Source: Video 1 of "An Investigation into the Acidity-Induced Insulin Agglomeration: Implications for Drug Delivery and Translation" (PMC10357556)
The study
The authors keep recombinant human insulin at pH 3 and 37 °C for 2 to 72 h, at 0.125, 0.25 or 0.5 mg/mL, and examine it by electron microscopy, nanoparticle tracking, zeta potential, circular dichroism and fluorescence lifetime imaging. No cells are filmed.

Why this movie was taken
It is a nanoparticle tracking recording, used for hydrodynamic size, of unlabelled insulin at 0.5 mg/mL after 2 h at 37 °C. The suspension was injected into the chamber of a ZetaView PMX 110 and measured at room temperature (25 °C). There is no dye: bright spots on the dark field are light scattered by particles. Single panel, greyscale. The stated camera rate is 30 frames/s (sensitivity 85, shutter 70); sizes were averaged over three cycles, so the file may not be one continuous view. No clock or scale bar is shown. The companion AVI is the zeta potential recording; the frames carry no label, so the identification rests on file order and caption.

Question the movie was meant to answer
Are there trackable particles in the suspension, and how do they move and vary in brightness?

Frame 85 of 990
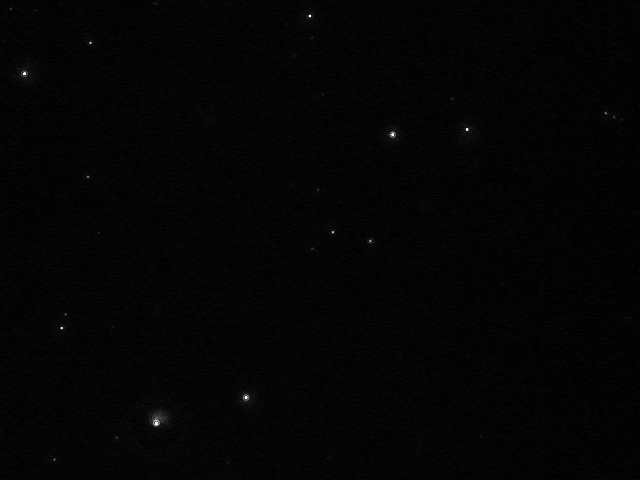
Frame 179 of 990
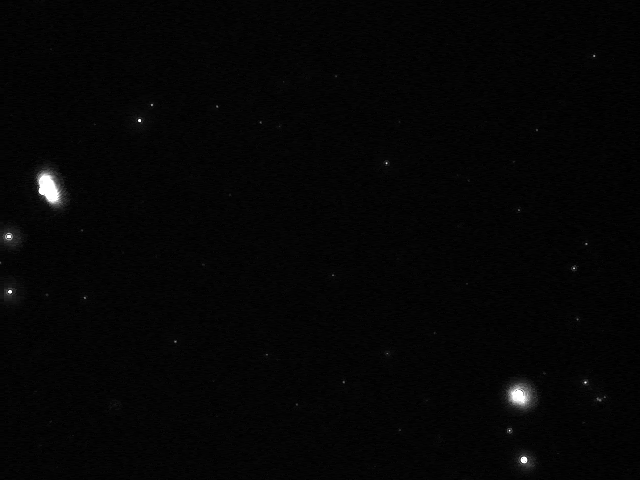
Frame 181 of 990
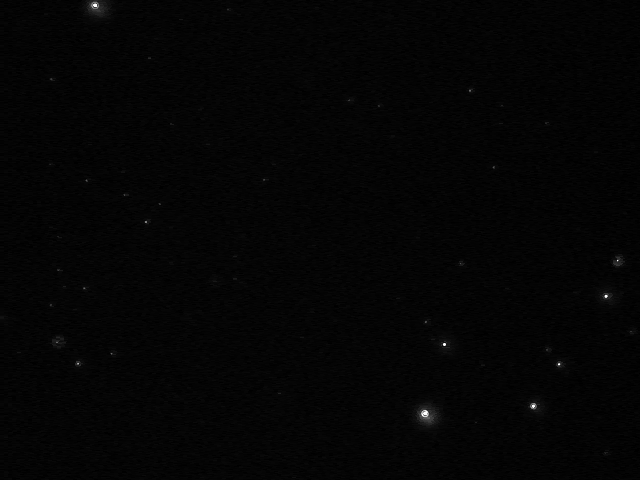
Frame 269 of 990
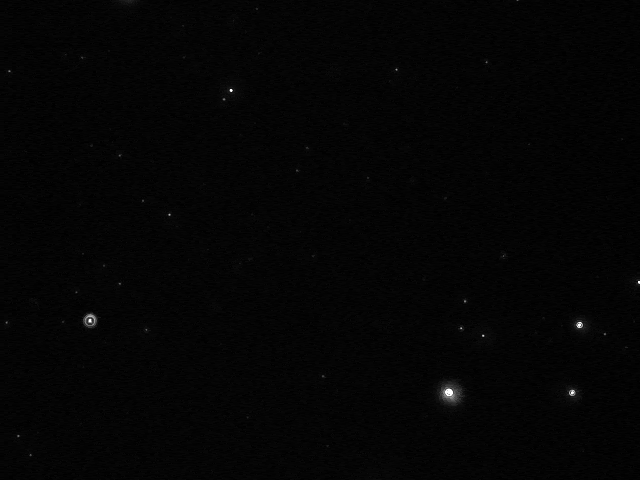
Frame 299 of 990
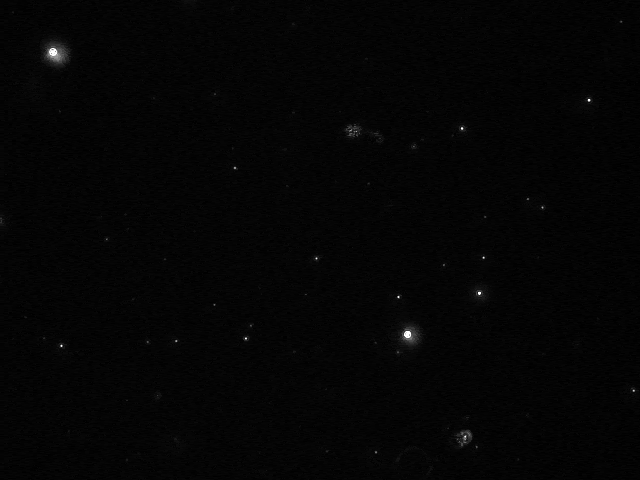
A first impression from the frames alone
Flash timing could act as an internal size clock that needs no scale bar. Seen: this assembly is a saturated lobed patch at 110, a point at 136 and 162, and lobed again at 179. The notes record a roughly forty-fold collapse near 112 and a tenfold flash near 949, with steadier particles nearby. Established: rotational diffusion slows with the cube of size, and at known temperature and viscosity it depends on no image scale. Inference: flicker correlation times could estimate the sizes of irregular particles independently of tracking, and combined with translation might recover the missing pixel size. Scattering lobes from a large body can sweep past after only a small rotation, so the relation needs modelling.

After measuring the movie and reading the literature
Flashing clumps are real but not a ruler
A bright, uneven clump in this insulin suspension flashes more than a hundredfold while some of its neighbours stay steady, probably because it tumbles, but in neither movie does flash timing follow how fast the flashing particles diffuse, and the image scale it was meant to recover is printed in the supplement.

Three tests this idea needs could not be run: there are no beads or clusters of known size, no direct view of rotation, and no buffer-only control. The one that could, flash timing against diffusion, gave the expected relation in neither of two movies, though its power is limited.

The film shows light scattered by an unlabelled insulin suspension. Most spots are small agglomerates in Brownian motion: with the pixel size and temperature on the instrument sheet, my tracks give a median diameter of 114 nm against its 113.4 nm, supporting the frame rate and the movie's identity.

About 9% of bright tracks in this movie (69 of 750) and 8% in the companion (38 of 492) flicker strongly. The left-edge assembly of frames 91-179 is the extreme: its recorded light varies at least 250-fold and rises sixty-fold and falls again within two kept frames. Six of 14 neighbouring tracks stay steady, so the lamp or camera is not to blame; three others also vary about tenfold or more. Off-centre lobes come and go around it, and around one companion body with a steady neighbour. For these two, tumbling of an irregular scatterer is the most likely cause, but rotation was not measured, and another lobed body hardly changed in brightness. The remaining flickerers were not diagnosed individually. Touching agglomerates appear in micrographs of a more dilute sample; whether the flashers are insulin or debris cannot be told.

The size clock is not supported. Among flashers, persistence is unrelated to diffusion (0.06 and 0.03). Simulation shows this is decisive only if the bodies truly diffuse slowly. At the diffusion measured, the cube law predicts flicker too fast for this camera, yet some persistence is seen. The translational ruler is itself doubtful: the same assembly gives 4.6, 2.2 and 1.1 um2/s in successive clips, probably because moving lobes shift its centre. For large rough bodies the cube law should not hold at all (estimate). Brightness changes in ordinary tracks run opposite to the clock and resemble movement through the light sheet.

In the idea's favour, flicker persistence is partly repeatable per particle, and the principle is established: scattering flicker already gives rotational diffusion of single nanorods (PMC10339794), and microscope video that of anisotropic colloids (PMC8076158). Nor is a scale missing: Figure S4 prints 0.703 um per pixel.

The practical lesson is a caution: tracked sizes of lobed, flashing bodies in such files should not be trusted without checking.

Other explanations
1. Motion through the light sheet or focus (z diffusion). FOR: among tracks with max/min>8, faster diffusers have longer correlation (rho 0.28, n=126; 0.47, n=93), opposite to the clock; simulated z diffusion gives lag-1 of 0.26-0.60 at 30 frames/s, like the observed 0.2-0.55. AGAINST, for the left-edge assembly: a single-frame rise and fall with off-centre lobes at a persistent position is not what defocus gives. About 75% as main cause for ordinary tracks, 15% for the two lobed flashers. It was not separated track by track among the 69 and 38 flickerers, so some of those may be this.
2. Several particles overlapping or a loose cluster rearranging. FOR: two spots at frames 103-107. It would also break a rigid-body clock. About 15%, and may accompany tumbling.
3. Saturation, haloes or compression. FOR: bodies clip at 255 and rings surround bright spots, so lobe shapes and peaks are unreliable. AGAINST: clipping understates flashes and cannot create the collapse to 520. About 4%.
4. Laser or camera fluctuation. AGAINST: 6 of 14 neighbours in the same clips stay within 1.3-1.7-fold; background median stays 4-5. About 1%.
Not exclusive with these: dust, bubble or fibre rather than insulin (no buffer-only control); shear or the companion's pulsed field turning bodies. The main movie drifts up to about 0.8 px per kept frame, so rotation need not be thermal, which would also spoil the clock. Untested.

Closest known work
Nearest: PMC10339794 (opened passages): single freely diffusing gold nanorods in dark-field scattering; rotational diffusion from the intensity autocorrelation of each event, stating that rotation scales with the cube of size and is more sensitive to size than translation. Same: flicker autocorrelation of single particles as a size measure. Different: dipolar nanorods, polarisation control, nanosecond timing.
PMC8076158 (opened passages): rotational and translational diffusion of small anisotropic colloids from ordinary microscope video; describes blinking between crossed polarisers whose correlation time gives rotational diffusion. Same: flicker and translation combined from video. Different: known shapes, ensemble analysis, bright field.
PMC10912601 (opened passages): contrast of scattered fluctuations gives particle shape, not size.
PMC13084620 and PMC6600421 (openings only): rotational diffusion by DLS; NTA scattering intensity revealing aggregates.
Left as new: only the idea of using irregular aggregates in an unmodified ZetaView file, which these data do not support. The search covers titles and abstracts of open papers.

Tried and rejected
A check returned nothing (slow script, presumed timeout; rerun as 12). A check failed on a library argument (rerun as 20). A gap-free autocorrelation over all 90 frames was rejected because clips are separated by an unknown pause. A clock test on all bright tracks was set aside because z motion probably dominates; its sign was opposite to the clock (rho 0.21 and 0.31; CV>0.35 only, 0.32 and 0.45). Fitting decay times per particle was not attempted: 15 or 30 detrended samples give a lag-1 scatter of about 0.2 even in simulation. 'Steady in smooth beads' is not testable here. The companion body's drop from naive D 14.4 to 2.5 um2/s fits lobe wander but also plain localisation noise.

